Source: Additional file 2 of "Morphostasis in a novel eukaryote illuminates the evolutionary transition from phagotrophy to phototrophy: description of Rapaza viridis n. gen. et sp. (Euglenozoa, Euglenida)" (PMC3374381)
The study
The authors isolated a euglenid flagellate and a green alga, Tetraselmis sp., from the same tide pool in British Columbia, grew them together with the alga supplied as food, and characterised the euglenid by light and electron microscopy, growth experiments and a gene tree.

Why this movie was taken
It is part of the description of live behaviour, here of one R. viridis cell together with one Tetraselmis cell. Live, unstained cells were filmed in colour on a Zeiss Axioplan 2 light microscope; the contrast mode is not stated for the videos. There are no fluorescent markers; the green is natural pigment. Single panel, no labels, clock or scale bar. Playback is three times faster than actual speed; the frame interval is not given, and about half of the frames are repeats. Swimming R. viridis cells measure about 10 to 38 µm long.

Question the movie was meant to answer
How do the two cells behave towards each other, and how do their shapes and positions change over time?

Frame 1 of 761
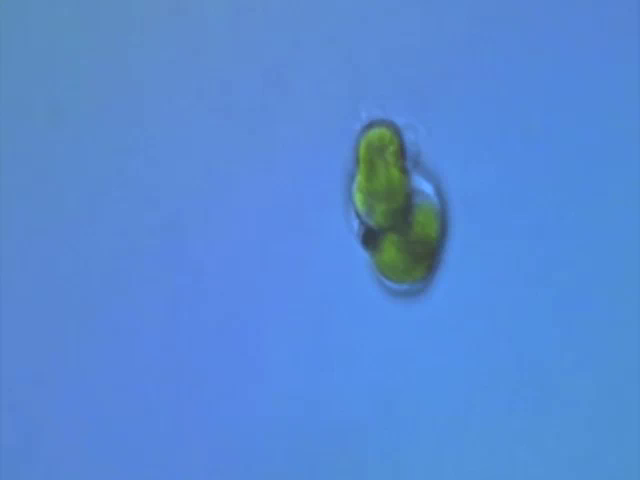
Two flagellates, both carrying chlorophyll, are in close contact: the euglenid *Rapaza viridis* and its food alga, *Tetraselmis*. Euglenids have a pellicle of protein strips backed by microtubules, which in flexible species can slide and let the cell change shape. Phagotrophic euglenids take in prey through a feeding apparatus near the flagellar opening. *Tetraselmis* is a prasinophyte-like green alga with a cup-shaped chloroplast, four flagella and a fairly firm wall of fused scales, the theca. The movie asks whether a euglenid that has plastids also acts as a predator, and how its body handles prey close to its own size.

The larger, rounded cell is probably *Rapaza*, because its pigment lies in separate masses surrounded by clear cytoplasm. The narrower, more evenly pigmented cell is then *Tetraselmis*. They overlap lengthwise, and a clear margin seems to run around the alga's inner end while its other end projects freely. This suggests that capture or engulfment has already begun, although one cell lying over the other could look similar. The alga's slight waist may mark where it is gripped. Faint threads near its free end are probably flagella, but their owner is unclear, as is the identity of the dark body beside the contact. One frame cannot show whether the alga is moving inward.

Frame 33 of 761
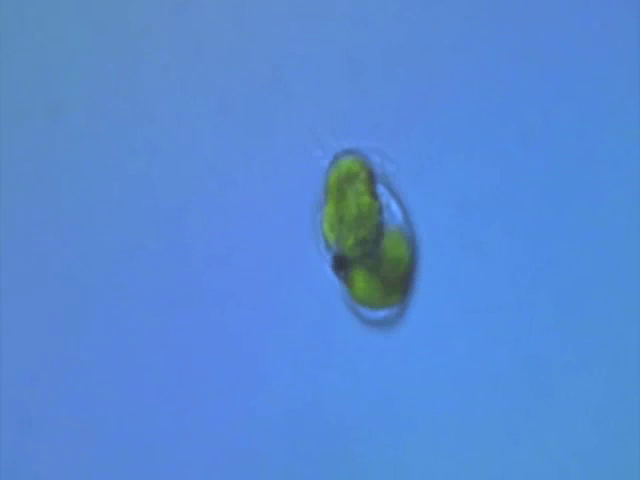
*Rapaza* keeps firm hold of the alga while its own body changes shape: the two cells travel and tilt as one unit. The euglenid becomes shorter and rounder for much of the interval, cutting the pair's length by about 15%, with its pigmented masses filling the rear and flank. It then lengthens again, with clear cytoplasm back at its rear end. This reversible change fits pellicle strips sliding past one another (euglenoid movement), though a roll of the joined pair could contribute.

*Tetraselmis* keeps its overall length, as expected of a walled cell. Its narrower outer part and broader inner part are plain while the euglenid is rounded and soften as it lengthens, so the waist may come from the grip rather than the alga's own shape. The euglenid's thin outline now runs further up both of the alga's flanks, leaving less of it projecting. That supports partial engulfment, but rotation could also expose this margin, so inward progress is not yet proven.

Fine threads changing position around the alga's free end suggest at least one cell still has beating flagella. A dark body stays beside the alga's inner end, and a second shows on the opposite flank while the euglenid is rounded. A free *Rapaza* in the companion movie also carries a dark red-brown body, so these are probably contents of the predator rather than passing debris.

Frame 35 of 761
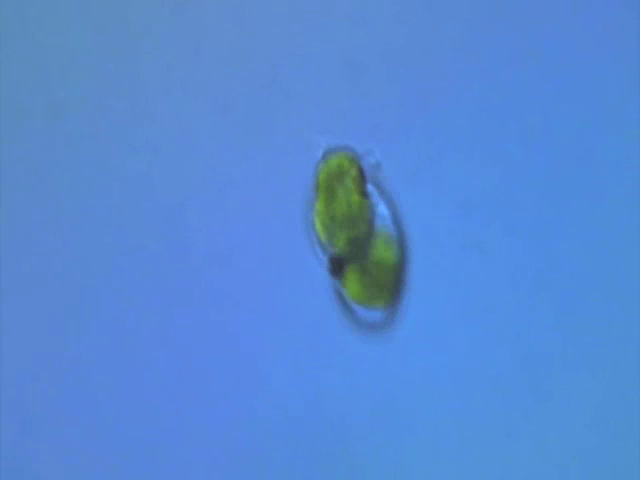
*Rapaza* and *Tetraselmis* stay locked together over this very short interval, drifting and tilting slightly as one unit. The alga has made no measurable inward progress: its free end projects at least as far past the euglenid's margin as before, and its inner end still lies beside the dark body. If this is engulfment, it is slow or paused compared with the pair's movement.

*Rapaza* looks marginally longer and narrower, with its rear pigmented masses closer together. Slight pellicle sliding could do this, but so could a small roll of the pair, and the change is too small to count as a contraction. The alga keeps its shape, as its theca would predict.

The faint threads around the alga's free end have shifted again, consistent with flagella still beating, though their owner remains unclear. The dark body moves with the pair, which strengthens the view that it is attached or internal.

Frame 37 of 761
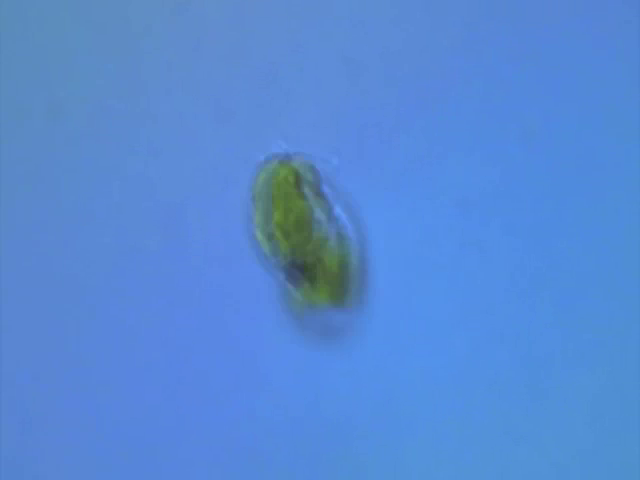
*Rapaza* and *Tetraselmis* stay joined and are carried sideways together by roughly half the pair's width or a little more, a larger displacement than in the previous short interval. A jump this abrupt, with the pair keeping nearly the same orientation and face, fits a movement of the stage or of the water at least as well as thrust from the flagella whose faint threads still surround the alga's free end. The dark body keeps its place beside the alga's inner end during the shift, again fitting something attached or internal.

Neither cell can be said to have changed shape. The current image appears to blend two successive positions, so the pale band along the alga's flanks, its apparently narrower pigment and the euglenid's smeared rear should not be read as the predator's body spreading around its prey. Engulfment has therefore gained no new support here; what the interval does show is that the attachment holds while the pair is displaced quickly.

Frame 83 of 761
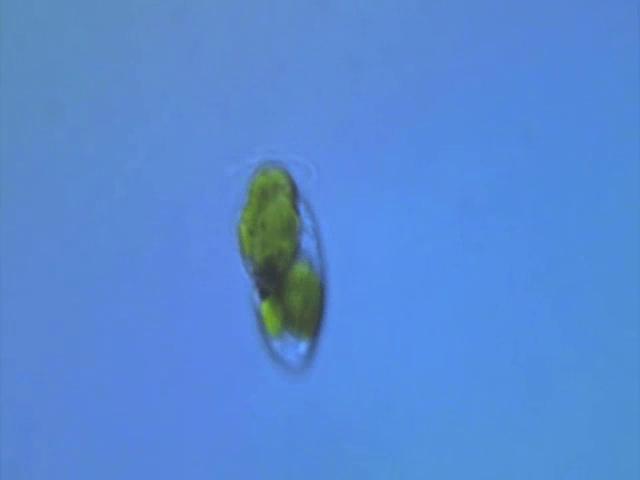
*Rapaza* goes through a full cycle of contraction and re-extension while holding the alga. It quickly becomes short and broad, with its plastids crowded around the alga's inner end, then lengthens more gradually to a tapered body with clear cytoplasm at the rear. Both phases show a continuous outline change while the alga stays similarly oriented, so euglenoid movement explains them better than a roll alone. Such squeezing may help work bulky prey inward, though that is a guess.

*Tetraselmis* starts as a smooth oval but acquires a narrower outer part and a broader inner part, and this shoulder persists as *Rapaza* lengthens. The euglenid's thin margin now follows both sides of the inner part, strengthening the case for partial engulfment. The shoulder may mark the rim of the feeding opening, possibly compressing the alga. Much of the alga still projects, so ingestion is far from complete.

Curved threads sweep to both sides of its free tip, making the alga's own flagella, still moving, a likely source.

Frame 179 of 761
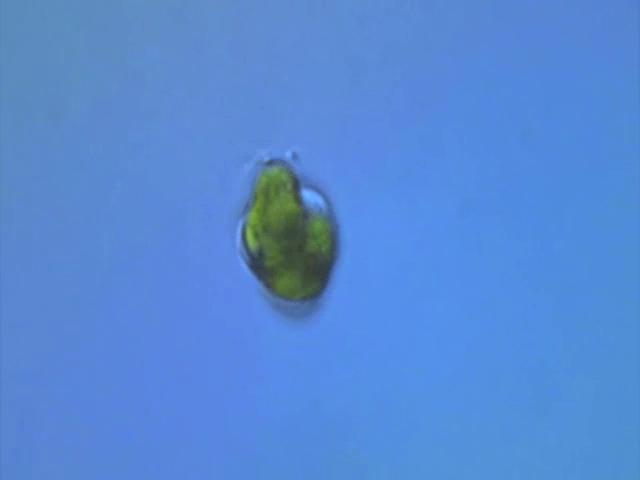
*Rapaza* contracts again without letting go. It shortens quickly by roughly a quarter and broadens, moving its clear rear cytoplasm forward and packing its plastids around the alga's inner end. A clear bulge then stands beside the projecting part of the alga, probably cytoplasm displaced toward the front or the swollen edge of the feeding region. A weaker partial extension briefly reopens the clear rear tip before the cell rounds up again, so it now spends longer contracted than in the previous cycle.

*Tetraselmis* is most sharply shouldered when *Rapaza* is contracted and smoother during the partial extension. This link supports squeezing at the rim of the opening, although a covering margin could produce the same outline. The alga's inner end, distinct early in the contraction, merges with the euglenid's plastids. It may have moved deeper, but overlap could also hide it, and its tip projects about as far as before. Threads looping from that tip keep changing position, so the alga's flagella are probably still beating.

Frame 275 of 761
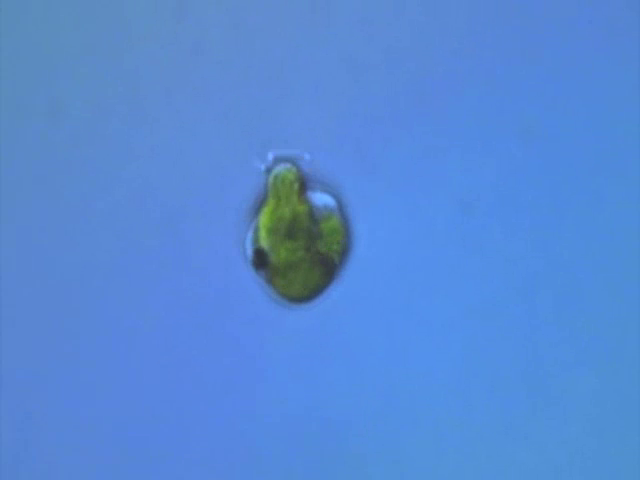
*Rapaza* now alternates repeatedly between an extended and a contracted body: it lengthens fully, rounds up, lengthens again and ends contracted, about a quarter shorter and broader than at full stretch. Each extension separates its plastids and reopens the clear rear tip; each contraction packs them around the alga and raises the clear bulge beside the alga's exposed part. Such repetition makes active euglenoid movement much likelier than rolling, probably through pellicle strips sliding.

*Tetraselmis* changes shape in step, a nearly smooth oval during extension and a narrow neck above a broad inner part during contraction. The neck is now narrower than at the start, fitting a tightening feeding rim around a deformable alga. Even so, the two full stretches leave about the same length of alga exposed, so this pumping has not yet produced clear net ingestion within the interval. Shifting threads at its tip suggest its flagella still beat.

The dark body shifts with the cycle, from the alga's inner end during extension to the flank during contraction, where a second dark patch stands on the opposite side. Both are probably carried within *Rapaza*'s cytoplasm. A faint orange-red spot shows beside the alga's neck in some contracted views and could be an eyespot of either cell.

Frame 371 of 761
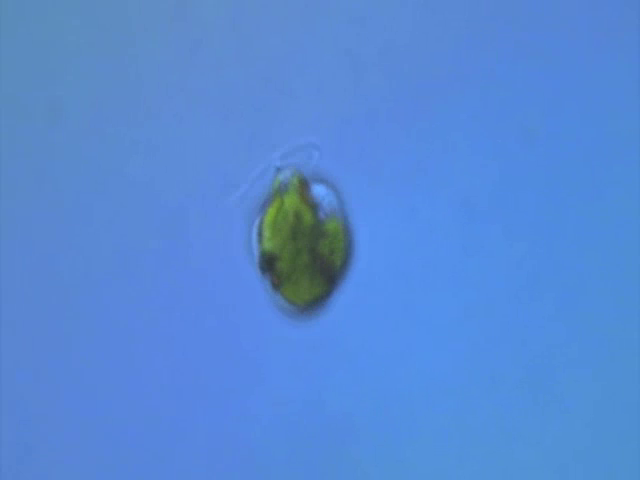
*Rapaza* rounds up a little further, then makes one more slow extension and contraction, and the alga's exposed part becomes clearly shorter. At the height of this stretch the euglenid again reopens its clear rear tip and separates a bright plastid there, yet only about half as much alga stands beyond its front margin as at the previous two full stretches, and the pair is about 10% shorter overall. Comparing like phases of the cycle largely removes the effect of contraction, so *Tetraselmis* has probably moved deeper, although a weaker stretch or slight roll could contribute. *Rapaza* then shortens, and its plastids crowd together around the alga's inner part. At least two dark bodies follow this cycle, moving inward and then back to the flank, as internal contents displaced by pellicle sliding would.

*Tetraselmis* keeps a neck through the stretch and the second contraction, and the neck ends as a short cone nearly continuous with the predator's outline, clearing the adjacent bulge by about half as much as at the start. Its tip, pigmented to the end in earlier cycles, has turned pale. The chloroplast may have been squeezed back from the tip, or a turn of the alga may have brought its pale flagellar pit into view.

Threads arising at that tip still change position. If they are the alga's flagella, its flagellar end is outermost and it is probably being swallowed rear-first.

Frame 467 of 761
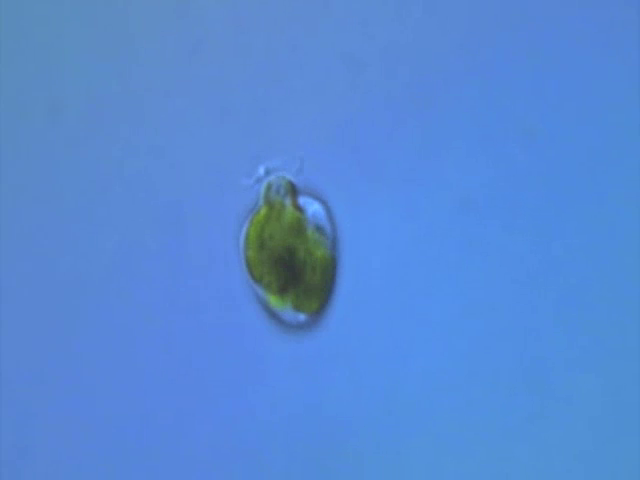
*Rapaza* makes one more full stretch, contracts quickly, then stays rounded for much of the interval before lengthening moderately and reopening a small clear rear tip. As in earlier cycles, contraction packs its plastids beside the alga, and the dark bodies shift between the alga's inner end and the flank.

*Tetraselmis* now keeps its neck even at full stretch, when it used to relax to a nearly smooth oval. The constriction has thus become more lasting, probably because the feeding rim stays closed around the alga, with the broad part held inside and only a small knob outside. The knob does not lengthen again when *Rapaza* stretches fully: it stays near the reduced length reached in the last cycle, and in contraction it clears the bulge by less than in the earliest contractions. The shortening therefore survives both phases, which makes real inward progress likelier than a temporary effect of contraction or tilt.

The knob's pale centre lies between pigmented sides, as expected where the cup-shaped chloroplast opens around the flagellar pit; in *Tetraselmis* the four flagella emerge from a depression at the apex (PMC8309209). With the shifting threads at its tip, this supports rear-first swallowing. Those threads often look shorter and more curled, perhaps from flagellar bending or changes in focus.

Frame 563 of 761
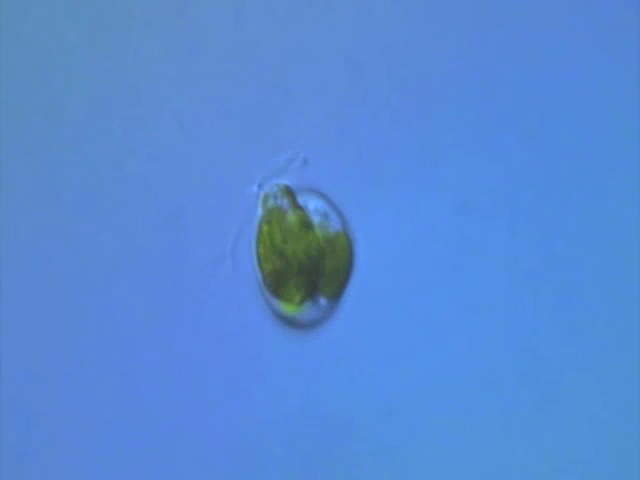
*Rapaza* keeps pumping and increasingly pushes its contents forward around the alga. It contracts quickly, partly relaxes, then rounds up for longer, reaching the shortest outline seen so far, before starting to stretch again and reopening a clear rear space. During the longer contraction, the clear bulge swells until it stands level with or slightly beyond the alga's tip, and a plastid moves into it; a slight tilt of the pair may exaggerate this. It withdraws as the cell lengthens, as expected if pellicle sliding displaces cytoplasm back and forth.

*Tetraselmis* still has a neck through the contractions, but as the last stretch begins it becomes a long, tapering body reaching near the predator's rear. The contracted pair is now about 15 to 20% shorter than in the early contractions, although the alga itself has not visibly shortened. That continues the trend toward deeper enclosure, although a forward-spreading bulge or a roll could also contribute. The tip barely clears the bulge at the end, but *Rapaza* is only partly extended then, so that view alone is weak evidence.

A long thread now trails along the flank while others reach outward. This shows at least one flagellum is not merely curled, but it could belong to either cell, so it adds little to the case for rear-first swallowing.

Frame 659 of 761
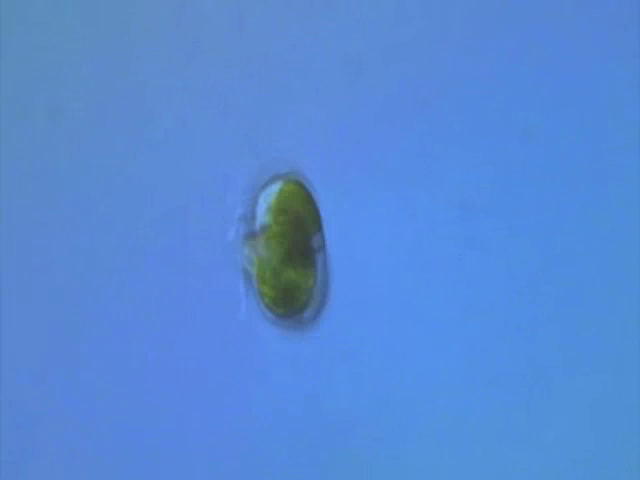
*Rapaza* brings its front level with and then, in this view, beyond the alga's exposed end, which comes to lie in a notch of the predator's outline. After a brief stretch, during which the small knob still stands clear, it contracts, and the clear bulge, with a plastid inside, rises beyond the alga's tip. In earlier cycles the bulge withdrew as the rear lengthened, but here it stays forward even as a clear rear space reopens. Cytoplasm displaced by pellicle sliding may be holding a new position around the prey, though a steady tilt of the knob out of profile could look the same.

*Tetraselmis* keeps only a small knob in the notch, with threads still shifting above it. For most of the interval the pair hardly moves or changes shape, the longest pause in pumping so far. Then, in one abrupt step, it becomes a narrow oval with pigment running almost end to end and the notch and threads on its flank. So sudden a change, with the front structures swung to the side, fits a roll of the whole pair rather than further pellicle movement. It therefore says little about ingestion, and blurred material still protrudes at the notch.

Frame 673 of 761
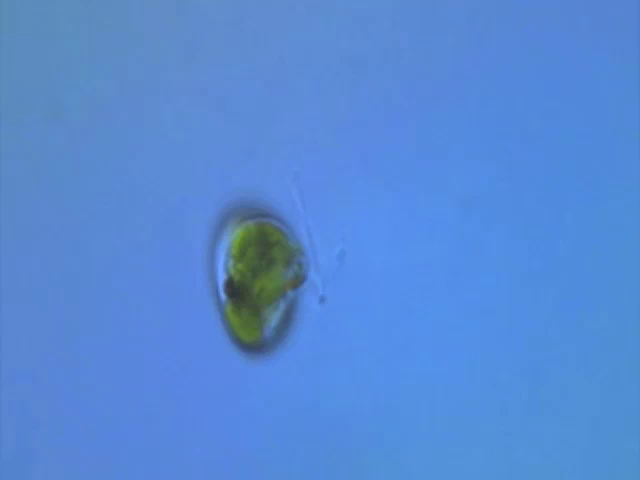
*Rapaza* and *Tetraselmis* turn over as one unit. The notch with its threads swings from one flank, over the end, to the opposite flank. As it passes the end, the pair looks heart-shaped, with a small algal tip beside the clear bulge, and the knob then stands out beyond the predator's front. Flagellar beating probably drives the turn.

Even so, from these several angles *Rapaza*'s clear margin encloses nearly all the pigment, and only a small, pale, grainy knob remains outside. That supports deep enclosure better than any single view, though not complete ingestion.

An orange-red spot, only faint beside the neck in some earlier profiles, is now clear next to the notch and is probably a carotenoid eyespot. If it is *Rapaza*'s, which in euglenids lies near the flagellar opening, the notch marks the predator's front and some threads may be its own; *Tetraselmis* also has an eyespot, so the attribution of the threads to the alga is less secure. A dark body lies on the far flank, a separate structure.

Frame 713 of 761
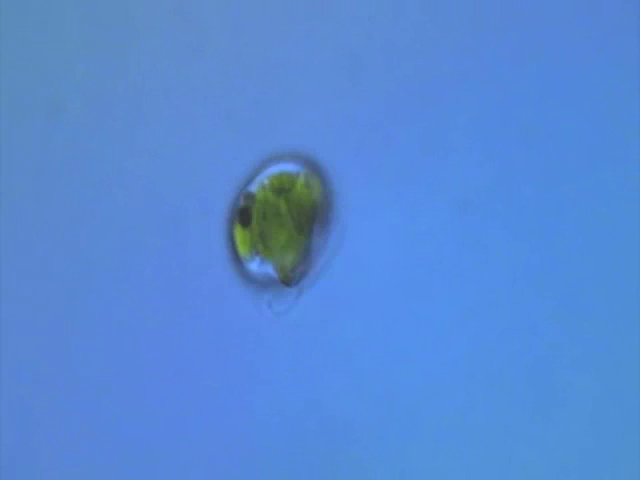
*Rapaza* and *Tetraselmis* now tumble repeatedly as one unit. Nearly the same views return, first the knob on the flank and then the knob at the end, so the rapid switches between pear and oval outlines are mostly rotation rather than pellicle-driven contraction. Beating flagella probably power the tumbling.

The turning gives the best evidence yet for partial engulfment. In two similar views the alga's broad, rounded inner end lies within *Rapaza*'s outline, with plastids and a clear rear space around it, while a narrow neck and pigmented knob project from the front. The knob projects about equally both times, so no ingestion is measurable here.

Threads converge on the knob from several angles, again favouring the alga's flagella and rear-first swallowing. Several dark bodies, and a reddish one near a rear plastid, show at different places around the prey. They lie outside the alga's outline and so are probably *Rapaza*'s own contents; the eyespot's owner remains uncertain.

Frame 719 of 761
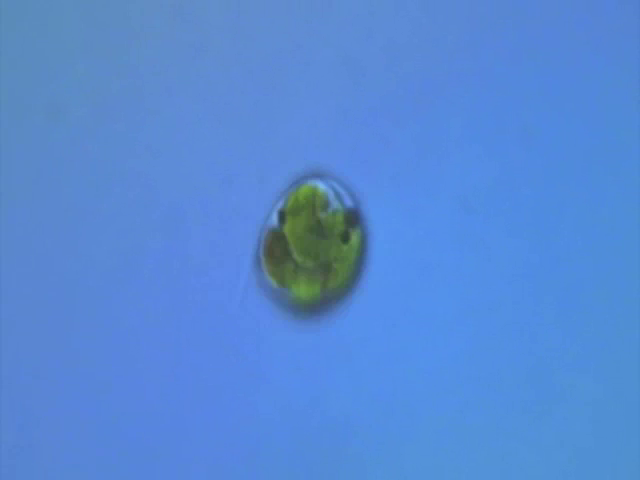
*Rapaza* and *Tetraselmis* keep tumbling together, probably driven by beating flagella. In rapid succession the pair looks broad, with curled threads around the alga's exposed end, then narrow and tapered, then egg-shaped. Changes this abrupt fit turning better than pellicle contraction.

The newest view gives a clear look at the contents of the predator. The alga's rounded inner end has a distinct edge cupped by *Rapaza*'s plastids, with clear cytoplasm and a continuous outer margin around both. This supports the alga lying largely inside, probably in a forming food vacuole, although no vacuole membrane can be resolved. No knob projects in this profile, but it was probably still on the flank moments earlier and may now face toward or away from us, so swallowing is not shown to be complete.

Three small dark bodies and a larger brownish one are visible at once. The brownish one seems too large for an eyespot. A free *Rapaza* in the companion movie carries a similar red-brown body, so it may be a regular inclusion or the remains of an older meal. It also lies on the flank where threads emerge, so it could instead be the alga's knob seen face-on.

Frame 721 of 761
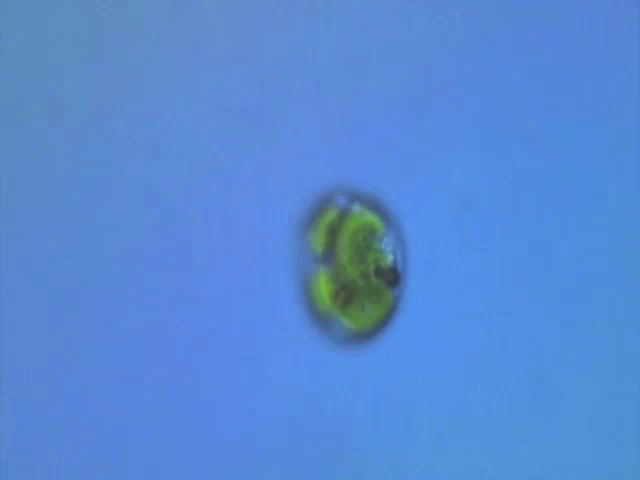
*Rapaza* and *Tetraselmis* roll again as one unit and shift sideways, showing another face of the predator. The brownish body moves from the flank to overlie the interior, and two dark bodies lie together at the opposite edge. So much internal rearrangement in so short a step fits rotation, not cytoplasmic flow or pellicle sliding, and flagella probably drive it although none can be seen.

The new face separates the two cells' pigment better. Two discrete plastids lie against *Rapaza*'s surface, divided by clear cytoplasm, beside a much larger central mass that is probably mostly the alga. Its brighter curved rim around a duller centre could be the cup-shaped chloroplast, though overlapping euglenid plastids might look similar.

The outline is smooth and no knob projects, for the second view running. The two views are only moments apart and a knob pointing toward or away from us would be hidden, so they do not show that the tip has gone in. The brownish body now looks smaller, so what it is remains open.

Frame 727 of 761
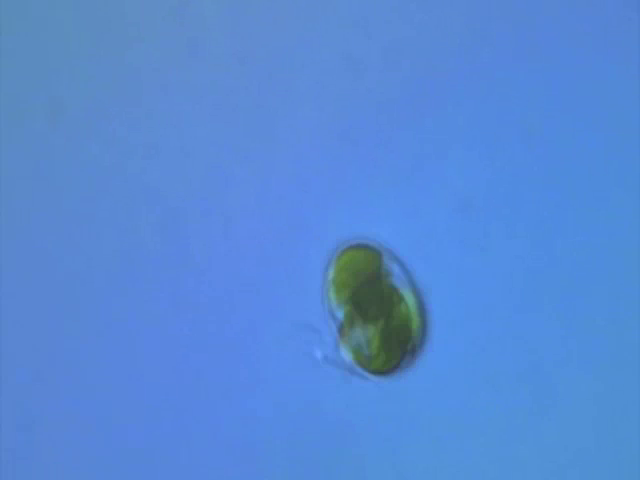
*Rapaza* and *Tetraselmis* turn quickly from a nearly round, end-on view to a long profile, then almost stop tumbling. Threads at the front keep changing position, so flagella are still beating.

This steadier profile supports deep enclosure. *Rapaza*'s smooth outline and clear margin surround almost all the pigment, and where the threads emerge, now close to the edge, only a slight reddish-edged bump breaks the outline. The knob may still point partly toward or away from us, so a small tip outside is not excluded. The darkest central zone is probably where the alga and *Rapaza*'s plastids overlap, so their boundary cannot be traced.

A reddish spot sits right beside the base of the threads, next to a pale area within the outline. That arrangement could be *Rapaza*'s own eyespot, flagellar pocket and flagella. It could equally be the alga's flagellar pit, just inside the feeding opening, with an eyespot of either cell beside it, so the case for rear-first swallowing is neither strengthened nor lost here.

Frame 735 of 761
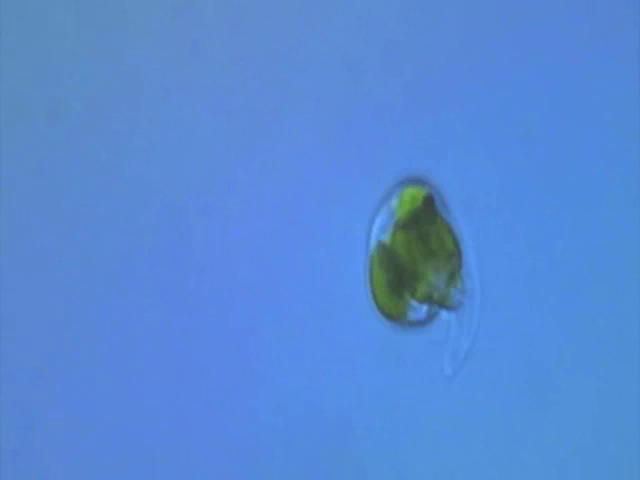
*Rapaza* starts tumbling again with the alga inside, and the turn shows the prey's internal layout better than before. Midway, *Tetraselmis* appears as a U-shaped mass of pigment around a pale pit. Its rounded closed end lies deep in the predator, with separate *Rapaza* plastids beside and behind it. That is the form expected of the alga's cup-shaped chloroplast, so the pale area noted previously is more likely its flagellar pit than *Rapaza*'s flagellar pocket. The pit keeps facing the side where threads emerge, which supports rear-first swallowing.

In the newest profile, the alga's pale, ragged open end reaches the predator's edge beside a clear front lobe and protrudes slightly, so enclosure is deep but not finished. At least two long threads trail from this site. They are probably the alga's flagella, though *Rapaza*'s own, which are long in a free cell in the companion movie, could emerge close by. The repeated changes of outline come mostly from rotation, so no inward movement can be measured.

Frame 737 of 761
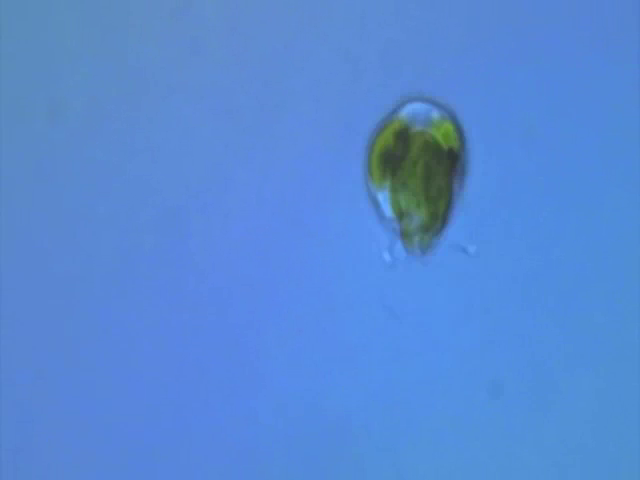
*Rapaza* and *Tetraselmis* roll together again and shift by about half the pair's length, with the euglenid's clear rear end leading. A small particle comes into view in the surrounding water at the same moment, so flow or a stage movement may account for some of the shift, with flagella supplying the rest. The new outline is mostly a change of view, so neither contraction nor inward movement can be read from it.

This lengthwise view shows the prey's position clearly. The alga's rounded closed end lies deep inside, capped by *Rapaza*'s clear rear cytoplasm and flanked by separate plastids and dark bodies. Its body fills roughly three-quarters of the predator's length and tapers to a cleft tip just beyond the euglenid's margin, so the opening has still not closed over it.

The pale pit lies just behind this cleft, and curved threads reach out on both sides. That near-symmetry fits *Tetraselmis*'s paired flagella emerging from their pit, strengthening the case for rear-first swallowing, although a thread belonging to *Rapaza* cannot be excluded.

